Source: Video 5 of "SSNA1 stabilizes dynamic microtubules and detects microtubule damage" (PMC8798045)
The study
The authors mix purified proteins in a flow chamber, with no cells, and use TIRF microscopy to test what human SSNA1 does on dynamic microtubule ends and on microtubule lattices. One part looks at SSNA1 together with spastin, an enzyme known to sever microtubules.

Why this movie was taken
It compares two conditions side by side. Stabilized (GMPCPP) microtubules made from bovine brain tubulin are red and attached to the coverslip. Left, "Control": pre-incubated for 10 min with SSNA1 storage buffer. Right, "+ SSNA1": pre-incubated for 10 min with 1 µM SSNA1 labelled with Alexa 488 (cyan; overlap with red looks whitish). Then 200 nM full-length human spastin, which carries no fluorescent label, was introduced at time 0; the spastin buffer contained ATP, and in the SSNA1 condition 1 µM labelled SSNA1 was kept in the solution. The printed clock (read as min:s) runs from 00:00 to 29:42. Scale bar 5 µm.

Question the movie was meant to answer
After spastin is added, what happens to the microtubules over time in each condition, and does it differ between the two?

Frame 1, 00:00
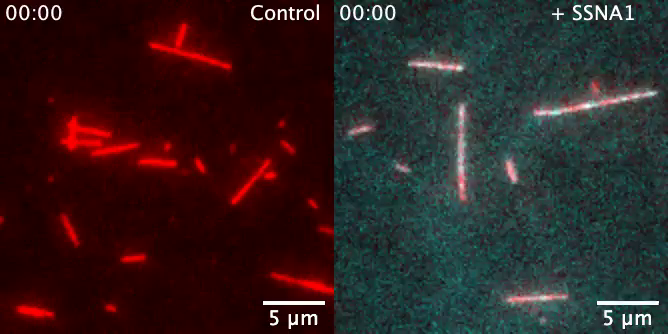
These microtubules are held in a stable state, so spastin should be the main thing that can take them apart. GMPCPP, a GTP analogue that tubulin hydrolyses very slowly, locks the lattice and suppresses the shrinkage of ordinary GDP microtubules. From other work, spastin is an AAA ATPase that assembles into hexamers on the lattice, grips tubulin's C-terminal tails and uses ATP to pull dimers out; enough local loss breaks the tube. SSNA1 is a small coiled-coil protein that self-associates and binds along microtubules. The experiment asks whether an SSNA1 coat changes spastin's attack, perhaps by covering its sites or by bracing the lattice.

At time zero, severing is not yet evident. Control microtubules, from short seeds to polymers several micrometres long, have largely continuous tubulin signal without clear gaps, including in the close-up; some cross or bundle. In the other chamber, SSNA1 already decorates the microtubules along most of their length, though unevenly, with some stretches and ends carrying less. The diffuse SSNA1 haze fits protein kept in solution. Spastin is unlabelled, so its binding must be inferred from lattice damage: gaps, dimming or fragment loss. Bleaching or detachment from the glass could mimic some of these.

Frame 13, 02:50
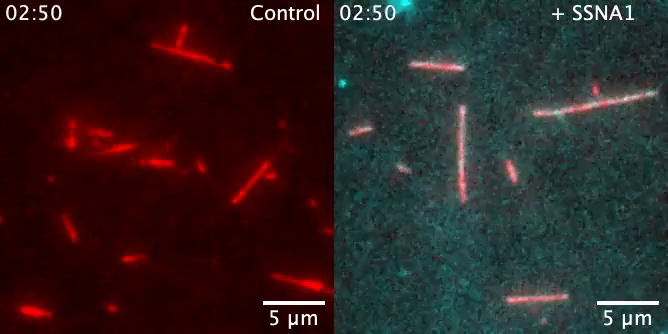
Spastin is now cutting the bare microtubules, after a lag of roughly a minute. The first clear damage, by 01:14, is in the crossed cluster, where one arm fades, and in a short microtubule beyond the upper end of the diagonal one; by 01:52 gaps separate the arms from the microtubule they crossed. By 02:50 that microtubule is itself interrupted, the long one above has thinned and broken near one end, and bare tubulin signal overall is down about 30%. Coated tubulin is down only about 4%, so if the chambers were imaged alike, bleaching explains little of this. The lag probably reflects spastin binding, assembling and pulling out many dimers before a protofilament wall fails. Fragments persist beside the breaks, as expected if the GMPCPP lattice resists shrinking from newly cut ends.

SSNA1-coated microtubules keep their length and show no clear breaks, so the coat appears to delay severing. SSNA1 signal on them falls by about a quarter, more than tubulin does; bleaching or partial displacement by spastin could explain this. Bright SSNA1 clumps away from microtubules are probably aggregates from solution.

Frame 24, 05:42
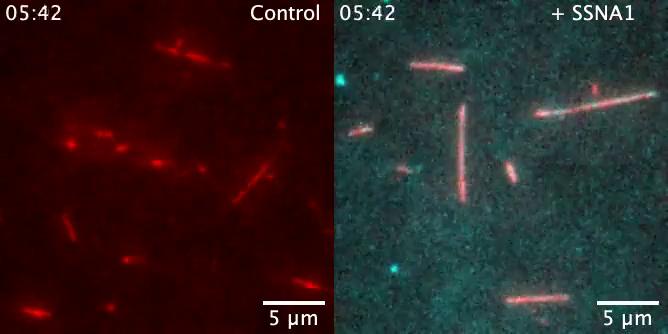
Spastin has moved from making the first cuts to consuming what is left of the bare microtubules. In the crossed cluster, the pieces separated earlier shrink to short stubs, mostly by about 04:46. The long microtubule above thins and breaks up into dim, uneven segments, and the one near the lower edge loses its thinner stretch, leaving a short remnant. The diagonal microtubule keeps most of its length but becomes faint and beaded, which fits many spastin hexamers pulling out dimers along its wall before it parts. Bare tubulin signal is down to about 40% of its start while coated tubulin stays above 90%, so bleaching is a minor part. Cut fragments keep losing tubulin: GMPCPP may slow spontaneous shrinkage, but they probably remain spastin substrates.

SSNA1-coated microtubules keep their length without a clear break, but the longest is being eroded at one place. A stretch of over 1 µm near its middle, at first the brightest in tubulin, loses about a third of its signal by 05:42 while its flanks lose about a tenth. The loss starts at an SSNA1-poor patch and spreads into the SSNA1-rich lattice beside it, where SSNA1 falls too. Slow tubulin extraction by spastin is the likely cause. The coat therefore slows spastin rather than excluding it.

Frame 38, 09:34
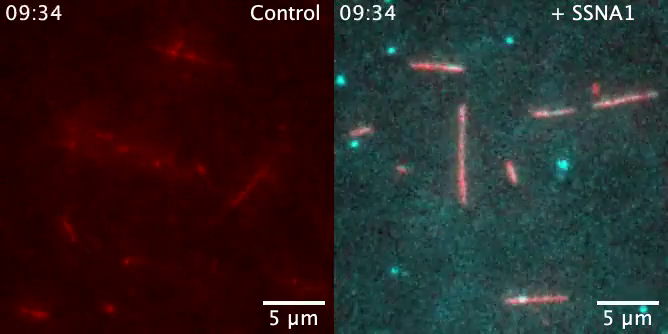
Spastin has now made its first clear cut in an SSNA1-coated microtubule, so protection is strong but incomplete. The stretch already thinning in the longest coated microtubule is only a faint thread at 06:02, and by 06:22 it is gone, leaving a gap of about 1.3 µm. Gradual loss followed by sudden failure fits tubulin extraction until the wall gave way, better than a whole piece released between two clean cuts. Erosion began at an SSNA1-poor patch, so spastin probably entered through a weak spot in the coat, although a lattice defect is also possible. The new ends then barely move; the gap is about 1.6 µm at 09:34, whereas control fragments kept wasting away. SSNA1 on the flanking lattice may limit further removal.

The other coated microtubules stay intact. Their SSNA1 signal sinks to roughly 60% of its start, through bleaching or net loss of SSNA1, yet the thinner coat still holds. An SSNA1 clump lands directly on the lowest microtubule at 09:34, without breaking it. Bare microtubules fade to about a quarter of their starting signal, against about 84% for coated tubulin, so most of the dimming is tubulin loss rather than bleaching.

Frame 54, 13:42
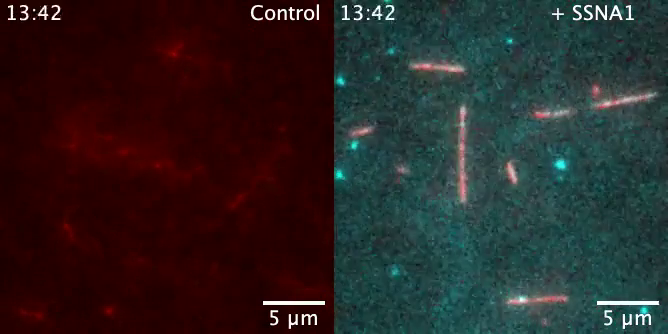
Spastin is finishing off the bare lattice while the SSNA1-coated one holds. In the control, the diagonal microtubule, still a several-micrometre beaded line at 09:34, fades along its upper part and is mainly a short stub by 13:42. A short remnant in the lower half of the field disperses into haze by about 11:48. Loss is now gradual, with few obvious new cuts, probably because little tubulin is left to remove. Bare signal falls by about another quarter while coated tubulin falls by about 5%, so bleaching contributes only modestly.

The coated microtubules keep their lengths, and the 06:22 gap has not clearly widened in over seven minutes. This strengthens the idea that a cut does not commit a coated microtubule to disassembly. The shorter piece beside the gap is thinner along its SSNA1-rich half: tubulin there is near three quarters of its start, against more than 90% at its outer end. That deficit built up mostly before 09:34 and grows only slightly now, so slow extraction may be running down; no break is certain. SSNA1 on several other microtubules is no longer falling and begins to recover, which suggests replenishment from solution.

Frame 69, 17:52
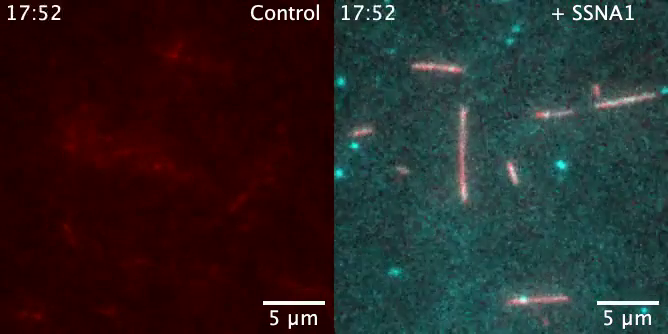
Spastin has little bare lattice left to work on, while most of the SSNA1-coated lattice stays essentially unchanged. In the control, the compact remnant near the lower edge fades almost into background, and the leftovers of the crossed cluster and the diagonal microtubule dim further. With signal this low, slow tubulin extraction cannot be separated from bleaching or defocus.

The longer coated microtubules keep their lengths and show no new break. The shortest one is the exception: it has lost about a third of its tubulin since the start, against about a fifth for the others, and may be shortening slightly, although it is near the resolution limit. The gap made at 06:22 has not clearly widened after more than eleven minutes. The shorter piece beside it is still patchy along its SSNA1-rich half, but tubulin there now holds level, so its weakening has stopped progressing. SSNA1 remains along the lattice, consistent with a stable or replenished coat.

One caution is that late stability could partly reflect falling spastin activity or ATP; the nearly consumed control can no longer rule this out. The strongest evidence for protection therefore remains the early minutes, when spastin was plainly cutting bare microtubules.

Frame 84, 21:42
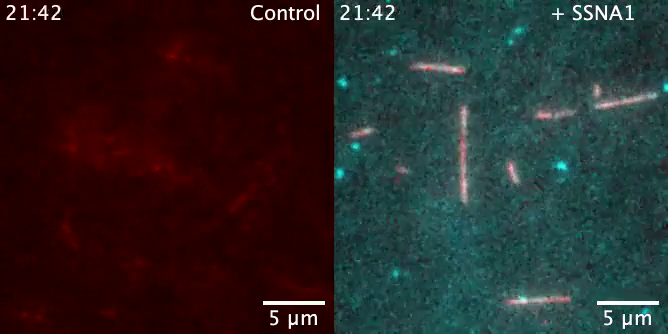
Tubulin loss has nearly stalled in both chambers, while SSNA1 is building up again on some of the coated lattice. No SSNA1-coated microtubule gains a clear break or shortens clearly, and the bare remnants lose little more. The gap opened at 06:22 is still about the same width more than 15 minutes later. The shorter piece beside it stays joined, its SSNA1-rich half faint and patchy, but the patchiness varies from frame to frame, so progressive extraction is not supported. The short side microtubule next to the gap, which carried little SSNA1 when the neighbouring lattice was cut yet survived, now shows about twice its early SSNA1 signal. SSNA1 in solution can evidently still join the lattice.

In the control, a few faint stubs, including the diagonal microtubule's remnant, persist with only slight dimming. If spastin were still working at its early rate, these stubs should probably have gone. Their survival may mean that spastin or ATP is running down, or that part of the residual signal is tubulin stuck to the glass, which spastin cannot process. Either way, this quiet interval adds little independent evidence for protection by SSNA1.

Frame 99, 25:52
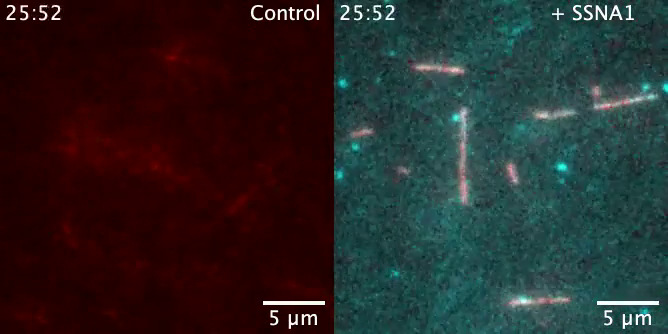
The SSNA1-coated lattice remains stable while SSNA1 keeps arriving from solution, both as clumps and along the microtubules. A compact SSNA1 clump settles beside the upper part of the long, upright microtubule by 22:40 and stays there through 25:52. Another appears near the far end of the longer piece flanking the old gap by 24:36. These are probably self-associated SSNA1 sticking to the lattice or the nearby glass.

The coat itself also gains SSNA1. On the shorter piece beside the gap, the outer end brightens in SSNA1 by over half between 21:42 and 25:52 with no change in tubulin, so extraction of tubulin is not the reason. The upright microtubule's upper stretch gains SSNA1 at about the time the clump arrives, so the clump may seed the lattice or add its own glow. Net gain despite any bleaching means that soluble SSNA1 is still binding; whether bound molecules also leave is not shown. No coated microtubule clearly breaks or shortens, and the 06:22 gap is not clearly wider after more than 19 minutes.

Control remnants persist with only slight dimming, so spastin's remaining activity is still uncertain.

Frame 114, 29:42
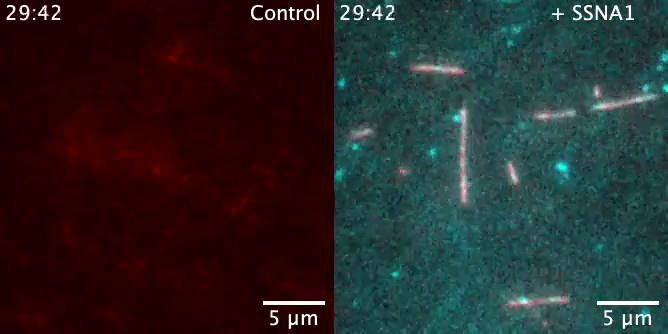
The SSNA1-coated lattice ends the half hour almost as it was after its single cut at 06:22. No coated microtubule gains a clear break, and that gap is still not clearly wider after more than 23 minutes. The upright microtubule's upper stretch stays SSNA1-rich; it stands out less because its lower part now gains SSNA1 as well, so the coat is still being topped up. SSNA1 clumps keep settling from solution, near the longer flanking piece by 28:26 and a short way from the upright microtubule by 28:46.

In the control, the last remnants dim slightly, the diagonal stub included; residual spastin activity, bleaching and defocus remain inseparable.

Overall, spastin began breaking bare microtubules within about two minutes and had removed about 80% of their signal by about 14, whereas coated ones suffered one clear cut and keep nearly three quarters of their tubulin signal at 29:42. SSNA1 therefore strongly protects this lattice. In a companion movie from the same study, GFP-spastin builds up on SSNA1-coated, Taxol-stabilized microtubules that outlast bare ones, so the coat probably hinders extraction or productive assembly more than binding. Spastin is unlabelled here, so this remains an inference.

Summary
GMPCPP-stabilized microtubules should resist spontaneous shrinkage, so spastin is the likely cause of their loss. Severing enzymes bind tubulin's C-terminal tails and are thought to use ATP to pull subunits out of the wall (PMC9233703). Bare microtubules began to fade by 01:14, in the crossed cluster and in a short isolated one, and gaps opened by 01:52. Half of their tubulin signal was gone by about 04:30, the cut pieces wasted to stubs and beaded, dim lines by 05:42, and about a fifth of the signal was left, as faint remnants, at 13:42. The slow dimming of those remnants afterwards suggests spastin activity, ATP or accessible tubulin was running low.

SSNA1 coated its microtubules unevenly from the start. Its signal on them fell to about 60% by 09:34, through bleaching or net loss, then partly recovered as SSNA1 joined from solution. All kept their lengths except the longest, which eroded locally for about three minutes, was a faint thread at 06:02 and split by 06:22, and perhaps the shortest, which lost about a third of its tubulin. The gap was not clearly wider at 29:42. The coat probably resists tubulin extraction.

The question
The movie clearly answers what happens in these fields. After spastin addition, bare microtubules break and largely disappear, whereas SSNA1-coated ones almost all survive. At 05:42 bare tubulin signal is about 40% of its start and coated about 90%; at 29:42 the values are about 13% and 73%. If the chambers were imaged alike, bleaching accounts for at most about a quarter of the signal, so most control loss is real. Protection is strong but incomplete. The mechanism is answered only partly, because spastin is unlabelled. A companion movie from the same study shows GFP-spastin accumulating on coated, Taxol-stabilized microtubules, which argues against simple blocking of binding or sequestration in solution as the whole explanation. This movie shows one field per condition.

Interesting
1. The cut in the coated microtubule did not spread: its new ends stayed nearly still for over 23 minutes, while control fragments wasted away. SSNA1 on the flanking lattice may stop further extraction. I am confident of the stability, less so of the cause, because spastin may have weakened. Adding fresh spastin and ATP after a cut, with or without SSNA1 washout, would test this.

2. The cut grew from an SSNA1-poor patch into a neighbouring stretch that was at first SSNA1-rich and bright in tubulin, losing about a third of its tubulin before it failed. Coat gaps or lattice defects could guide spastin. Against a simple rule, a short side microtubule beside the gap carried little SSNA1 early on and survived. With one event, this is a guess. Mapping many cuts against earlier SSNA1 density, with labelled spastin, would test it.

3. Some bare microtubules became beaded and faint before disappearing, suggesting partial wall loss at many sites. I am fairly sure, since coated tubulin dimmed far less over the same time. Electron microscopy at timed stops and a no-spastin bleaching control would help.

